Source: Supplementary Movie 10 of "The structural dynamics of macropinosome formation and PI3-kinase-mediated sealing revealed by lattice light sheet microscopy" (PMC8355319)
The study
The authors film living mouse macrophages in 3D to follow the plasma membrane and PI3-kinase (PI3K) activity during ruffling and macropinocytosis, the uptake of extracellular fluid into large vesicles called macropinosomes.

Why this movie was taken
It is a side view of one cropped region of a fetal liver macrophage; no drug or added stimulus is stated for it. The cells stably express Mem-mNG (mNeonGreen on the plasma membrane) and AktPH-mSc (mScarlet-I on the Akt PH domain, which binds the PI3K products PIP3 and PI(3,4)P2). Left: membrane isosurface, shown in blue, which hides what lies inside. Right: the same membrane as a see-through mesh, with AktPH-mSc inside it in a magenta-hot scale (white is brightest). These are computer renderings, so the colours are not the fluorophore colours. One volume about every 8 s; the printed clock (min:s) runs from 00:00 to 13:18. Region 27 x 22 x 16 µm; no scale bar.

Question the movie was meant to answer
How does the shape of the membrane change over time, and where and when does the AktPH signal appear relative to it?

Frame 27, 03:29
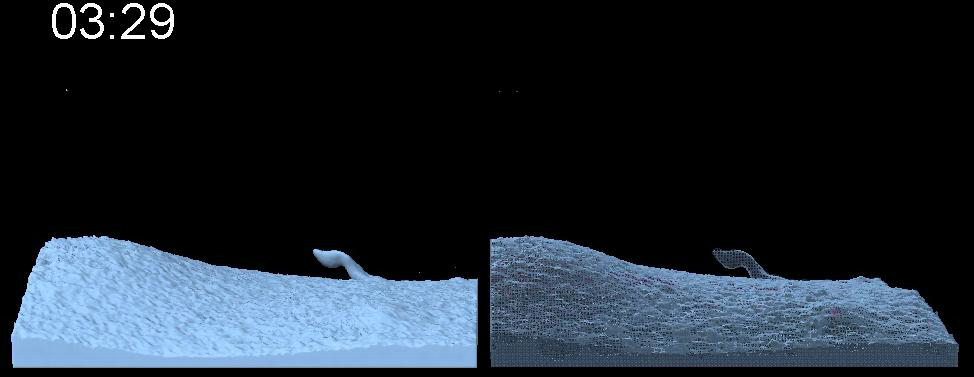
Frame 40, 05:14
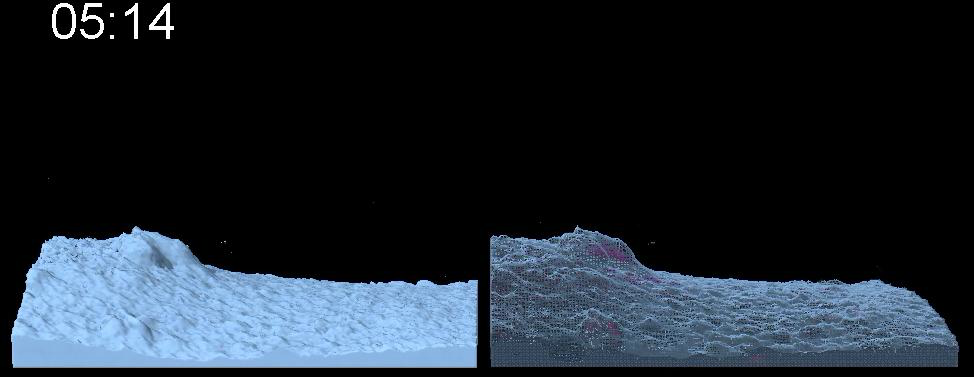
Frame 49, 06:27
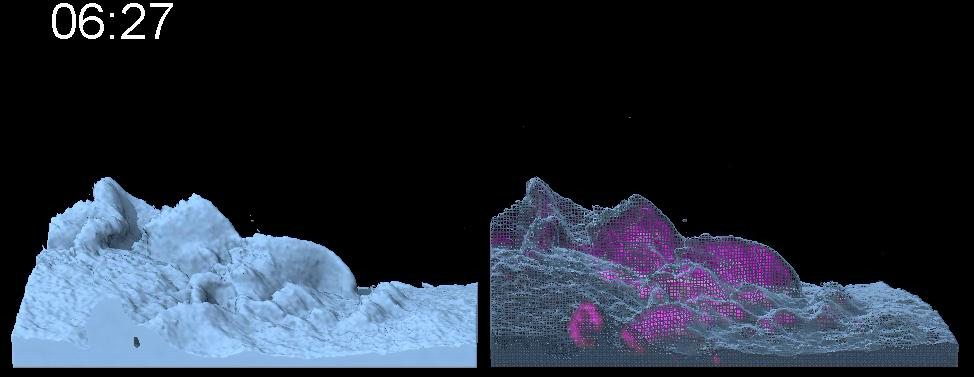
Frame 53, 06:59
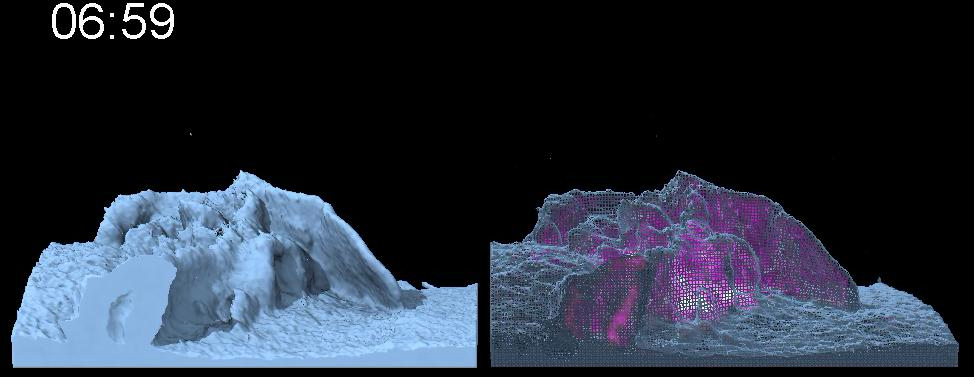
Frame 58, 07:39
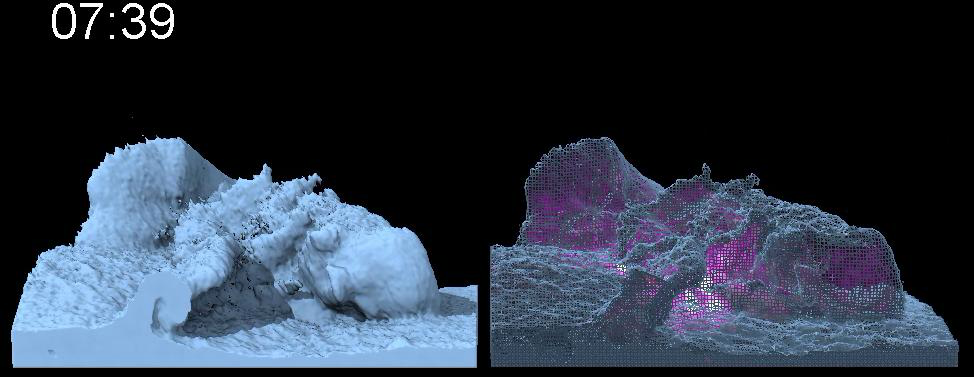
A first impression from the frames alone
Near-quiescent cell switches, with no stated stimulus, to a ruffling burst that lasts to the end of the movie. Seen: from about 03:45 to 04:42 the surface is almost smooth and nearly free of AktPH. After the single shoulder event near 05:06, small bumps roughen much of the slope by 05:38. Ruffling then spreads downslope by 06:27, merges by 06:59 and does not return to rest. Inference: the cell crosses a threshold in an excitable PI3K-actin system, perhaps triggered by the first macropinosome. The widespread bumps also allow cell-wide priming that precedes both. An undetected external cue is possible.

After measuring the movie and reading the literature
Calm macrophage surface erupts into lasting ruffling
In one untreated macrophage, a patch of surface that had been almost calm breaks out from several separate spots into dense ruffling that lasts to the end of the film; the authors already describe this event, and the images cannot show what set it off.

First, what is missing: no actin or Rac channel, no perturbation at onset, no uncropped movie and one cell. The cause of the burst cannot be tested here.

The event itself is real. The cropped surface of this untreated fetal liver macrophage is nearly free of AktPH from 03:29 to 05:14 (0-6 coloured pixels per frame). By 06:43 the count is 7400, and it stays near or above 2000 in every later frame sampled. Movie 9, the same cell from above, shows the same step: roughness about 8.8 at rest, 10.1 at frame 40, 15.6 at frame 55, with no later return to baseline. Two limits apply. A ruffle stands at 00:00, so the calm is a pause between bouts, and 'to the end' means the end of 13 min of a crop.

How does it begin? The shoulder lifts first (frames 36-38), then a separate ruffle appears at the front left (frame 39) and another at the front right (frame 41). AktPH in the analysed area is flat through frame 40 and strong from frame 42. Ruffling then fills in from the shoulder outward, with a moderate distance correlation (0.44). The authors date a macropinosome to 05:06, the very frame of the front-left ruffle. That weakens, but does not exclude, a trigger by that macropinosome. On the other side, a small bright AktPH spot sits at the upper-left crop edge from about frame 38, and in Movie 3 one marks the front-left corner before wrinkling starts there.

Rest followed by a burst recurs in 1 of 4 independent movies. In Movie 3 it is also multifocal, but it returns to rest about 150 s after the calm point. Movie 1 ruffles locally; Movies 14 and 7 are active from the start.

The best reading is a regional bout of constitutive ruffling with PI3K product building up. Excitable or bistable behaviour is established for fibroblast dorsal ruffles but only inferred here. Under LY294002 ruffling resumes without AktPH recruitment, against PI3K as a required switch; in human macrophages, however, blocking the calcium-sensing receptor removed PIP3 and ruffles together. Priming of the whole cell or an unseen cue remains open.

The source paper already describes the sequence, in the Movie 9 description and Fig. 5, and reports such regions in 4 of 11 constitutive cells. Only the order of foci is added, from one cell. Low interest.

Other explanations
1. The first macropinosome triggers the burst (about 15%). For: the shoulder is first, the authors date a macropinosome to 05:06, the largest spread starts there. Small bright AktPH spots precede ruffling in both bursts: at the upper-left crop edge here (from about frame 38) and at the front-left corner in Movie 3 (frames 19-23, before wrinkling there at frame 24). Against: the front-left ruffle, roughly 10 um or more away, appears in the same frame as the dated closure. A signal within one 8 s interval is not excluded.

2. Cell-wide priming or an undetected cue (about 20%). For: near-synchronous foci; the far margin retracts and the slope sinks before the burst. Against: no cue stated; bath is L-15 with glucose. It cannot be separated from the main explanation with these data.

3. Ruffling elsewhere moves into the crop (about 5%). For: left-edge roughness rises 1.5-fold at frame 34 only; patches migrate in LPS-treated cells. Against: shoulder and front patches arise inside the crop; the whole-cell view at 08:20 (Fig. 5a) is smooth around the patch, but is one time point.

4. Display artefact (<1%): both channels and two renderings agree.

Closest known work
Nearest: PMC8355319 (source, opened): the same event in the same cell. Left as new: only the order of foci.

PMC4289068 (passages read): fibroblast circular dorsal ruffles form spontaneously, start at points, travel at 0.12 +/- 0.03 um/s and recur (period 6 min in one example). Same: spontaneous, point-started, recurring dorsal ruffles. Differs: ring waves, fibroblasts, no PI3K probe in the passages read.

PMC5481797 (passages read): bistable fronts for spontaneous dorsal ruffles, with broken, chaotic patterns. Differs in geometry; macropinosomes fail where patterns are chaotic.

PMC4823870 (passages read): unstimulated macrophages ruffle through the calcium-sensing receptor, PI3K and Rac, with AktPH at ruffles; there, loss of this signalling abolished both PIP3 and ruffles, which counts against placing PI3K product wholly downstream. No burst timing in the passages read.

PMC8042924 (passages read): optogenetic Rac1 in RPE1 cells needs a threshold for dorsal ruffles.

Abstract or opening only: PMC6432713 (excitable Ras and PIP3), PMC5813501 (PIP3 amplification in cups), PMC7616836 (stalled-wave model).

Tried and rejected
A first script failed on a missing module, replaced by a check. Coarse tiles gave noisy onsets, some tiles never passing threshold; a finer grid with a resting-frame null was used. A clean single wave from the shoulder was rejected because the front patches start early. Side-view texture was too noisy at rest (about 12-15) to date onset. Movie 7 as an LY294002 test: the cell starts already ruffling, so it does not test a rest-to-burst switch. The claim that all foci precede any bright AktPH was dropped. The rod-like body floating above the cell at 03:54-04:26 was not pursued; no link to the burst is shown.

